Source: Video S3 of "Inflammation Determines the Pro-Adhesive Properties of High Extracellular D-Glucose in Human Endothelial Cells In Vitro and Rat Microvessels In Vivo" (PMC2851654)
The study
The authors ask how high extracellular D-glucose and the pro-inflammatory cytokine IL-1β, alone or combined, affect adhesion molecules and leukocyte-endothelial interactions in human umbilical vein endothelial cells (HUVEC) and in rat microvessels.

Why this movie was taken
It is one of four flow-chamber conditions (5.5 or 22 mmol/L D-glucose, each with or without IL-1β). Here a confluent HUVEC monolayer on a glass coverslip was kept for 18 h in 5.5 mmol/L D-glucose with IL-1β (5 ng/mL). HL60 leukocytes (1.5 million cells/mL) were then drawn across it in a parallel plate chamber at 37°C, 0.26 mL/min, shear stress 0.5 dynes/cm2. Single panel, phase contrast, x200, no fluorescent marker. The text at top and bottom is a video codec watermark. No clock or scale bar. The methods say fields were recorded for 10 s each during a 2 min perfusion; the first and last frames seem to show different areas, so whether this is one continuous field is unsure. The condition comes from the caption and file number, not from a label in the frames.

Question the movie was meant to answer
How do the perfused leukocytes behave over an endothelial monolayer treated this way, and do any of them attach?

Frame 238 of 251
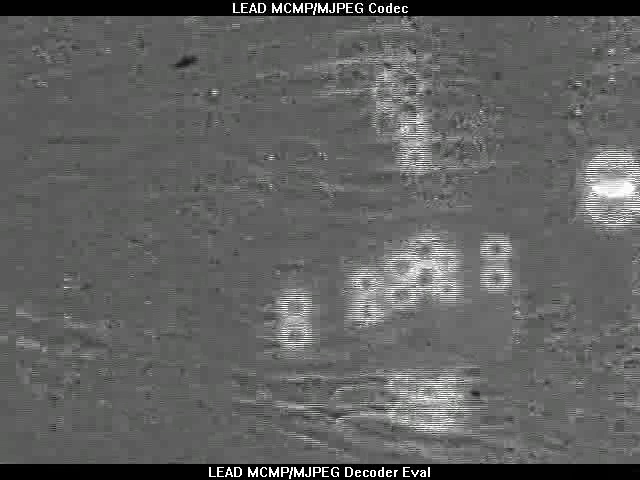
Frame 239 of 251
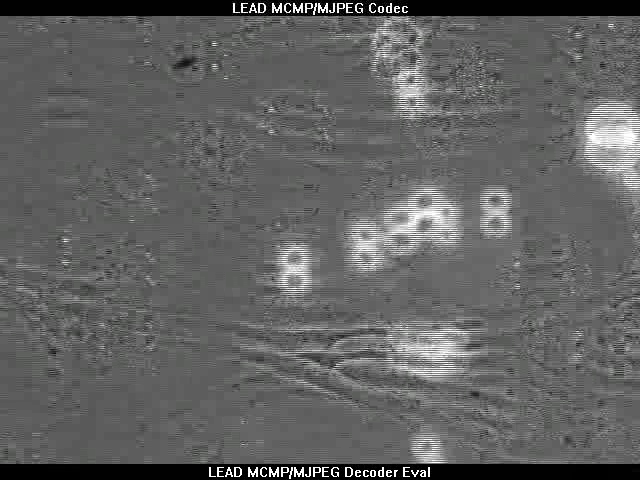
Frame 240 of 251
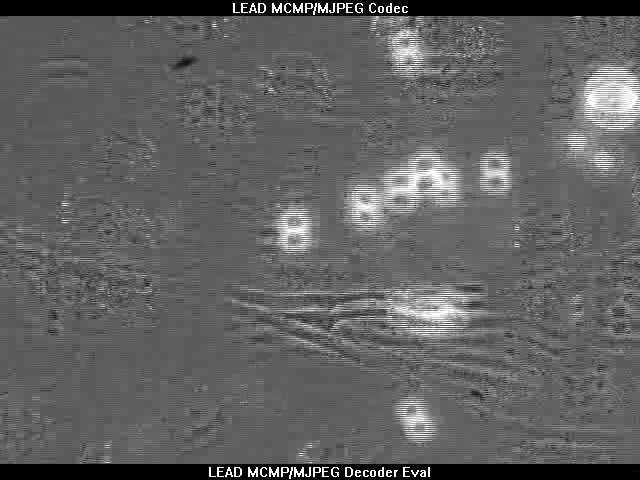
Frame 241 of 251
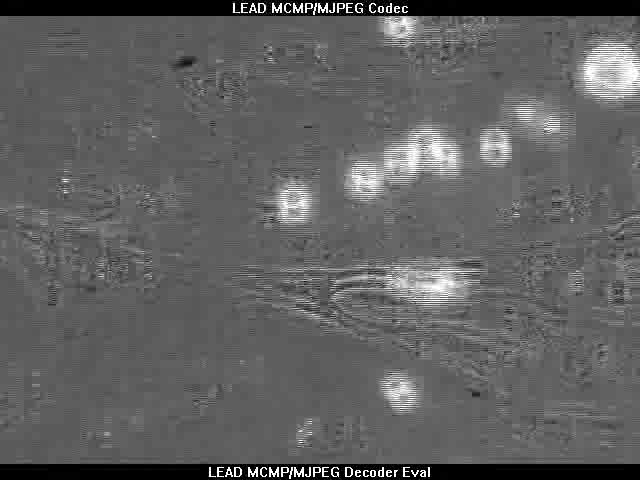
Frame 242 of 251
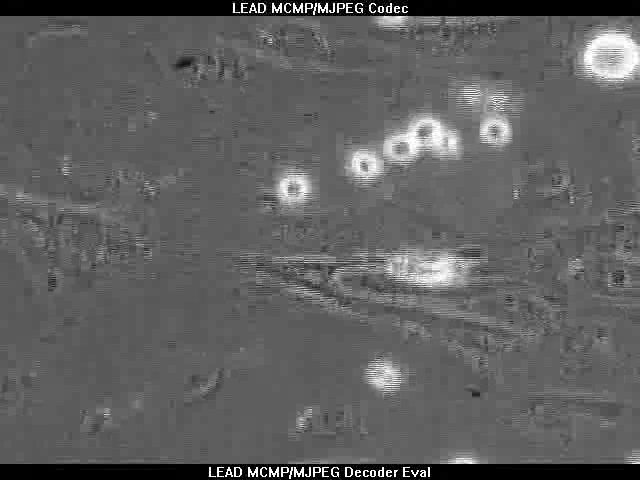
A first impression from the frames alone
The held group sits on an unusually featureless surface, so it may be bound to very thin endothelium or exposed matrix. Frames show the six motionless cells over a grey zone with little granule texture and no clear nucleus beneath them, while nuclei and granules are visible elsewhere in the same field. The adjacent endothelial cell is narrow, tapering and refractile, as if partly retracted. Established knowledge: integrins such as VLA-4 and VLA-5 bind fibronectin, so a small gap could hold leukocytes without any induced endothelial ligand. Inference: the strongest holding in the movie may come from monolayer damage or thinning and not from IL-1β-induced VCAM-1. Thin intact cytoplasm would look similar in phase contrast, so this is unproven, but it bears directly on how adherent cells are counted.

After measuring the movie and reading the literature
Held cells sit on ordinary smooth cell edges
Six leukocyte-like cells held on vessel-lining cells lie partly over smooth, featureless ground, but at least 34 separate patches in the same view are just as smooth, and nothing visible shows a hole or bare matrix beneath them.

What cannot be tested comes first: the six cells never leave, so the ground beneath them is never seen, and no stain shows whether it is covered. All tests concern ground beside them or elsewhere.

The first reader saw six held HL60 cells over smooth grey ground and suggested thinned endothelium or exposed matrix. The six do hold: over nine steady frames they move with the endothelium and at most 0.45 px downstream. The smooth patch is real. It is not unusual. An unpicked count finds 34 separate patches at least as smooth in the same field, 31 of them more than 60 px from any of the six. Moving the six-cell pattern round the field gives lower texture in about 12% of placements.

Compression makes this view blander, as it was recorded just after a stage move and was still sharpening at the last frame. That is only part of the reason: settled smooth areas in the first field look about as flat. There, smooth areas run from granular cell bodies to cell outlines, which suggests thin peripheral cytoplasm. That identity is inferred.

Elsewhere, held or slow objects show no preference: 9 of 18 have ring texture below the field median (S4 and first S3 field). S4 has the most holding and the least smooth ground; S1 and S2 have smooth ground and almost no holding. Smooth ground alone therefore does not hold cells.

Several results lean the other way. Four of the six cells rank in the lowest 13% for local texture. At pause sites later uncovered, 7 of 10 in S3 and 2 of 2 in S4 were smoother than the median, though most of the S3 sites lie on one cell's path and most pause sites could not be scored. One S4 track was slower on smoother ground (rho 0.77), another the reverse (-0.59), and the pooled correlation is null. In Figure 4 a cluster sits on fairly smooth ground. A modest preference for thin areas remains possible.

The source paper does not sort adherent cells by ground in the passages read. It does report that blocking VCAM-1 induction with PDTC left HL60 adhesion unchanged. Binding of leukocytes to matrix bared by contracting HUVEC is published (PMC2074486), with large visible retraction that is absent here.

Conclusion: the holding is real, the special surface is not shown, and matrix binding is untested. VE-cadherin and fibronectin staining under held cells would decide.

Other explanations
1. Intact but thinner endothelium holds better (about 12%). For: the paused-site lean (7/10 and 2/2) and low ranks for 4 of 6. Against: placement test 0.12; 9 of 18 elsewhere; cleaned speed-texture correlation null (S3 rho -0.20, 9 segments, 2 tracks; S4 rho -0.08, p=0.59, 45 segments, 12 tracks). One S4 track has rho +0.77 (slower on smooth), another -0.59. All underpowered.
2. Exposed matrix or monolayer damage (about 4%). For: a tapered, refractile neighbour; such binding is known in damaged HUVEC. Against: no gap edge; smooth ground without IL-1β holds almost nothing. Not testable without VE-cadherin or fibronectin stain.
3. Something else about the site, including a brief pause mistaken for arrest (about 4%): only 9 steady frames; several S4 cells pause and then move.
Separately, cell-to-cell capture could explain the line of six (about 15 degrees off the flow axis, from coordinates); no capture event is seen, and it is compatible with all the above.

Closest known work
Nearest: PMC2074486 (opened): contracting HUVEC expose matrix and neutrophils bind mainly there, via beta2 integrins. Same: HUVEC and leukocyte binding to bared matrix. Differs: photodynamic damage, large visible retraction (20-65% exposed), neutrophils, no IL-1β. Left as new: only an unproven preference of HL60 for smooth zones under IL-1β and flow.
PMC4927957 (opened): endothelial progenitors caught at gaps in subconfluent aortic endothelium at 0.7 dyn/cm2; different cell type, not raised by endothelial activation.
PMC2276058 (opened): review; VLA-4 binds VCAM-1 and CS-1 fibronectin.
PMC5652804 (search abstract only): endothelial retraction exposes collagen, more tumour-cell adhesion.
PMC3220016 (opened; no usable passage) and PMC4032264 (opened; not informative) are not used.

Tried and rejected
- First speed-texture correlations (S3 rho -0.53, S4 -0.31): rejected for repeated counting of a still cell, jumping or duplicate tracks and contaminated background; cleaned version is null.
- Three hand-picked smooth patches: replaced by the unpicked count.
- Codec as the main cause: rejected, since settled smooth zones look alike.
- My earlier statements that smooth ground is present in all 3 other movies (S4 has little) and that shift was at most 0.35 px (it reaches 0.45): corrected.
- A check returned no output; rerun as checks.
- Blob counts merge touching cells and include non-HL60 bright objects (for example debris in S4); used only to compare conditions. The same applies to some ring-test objects.

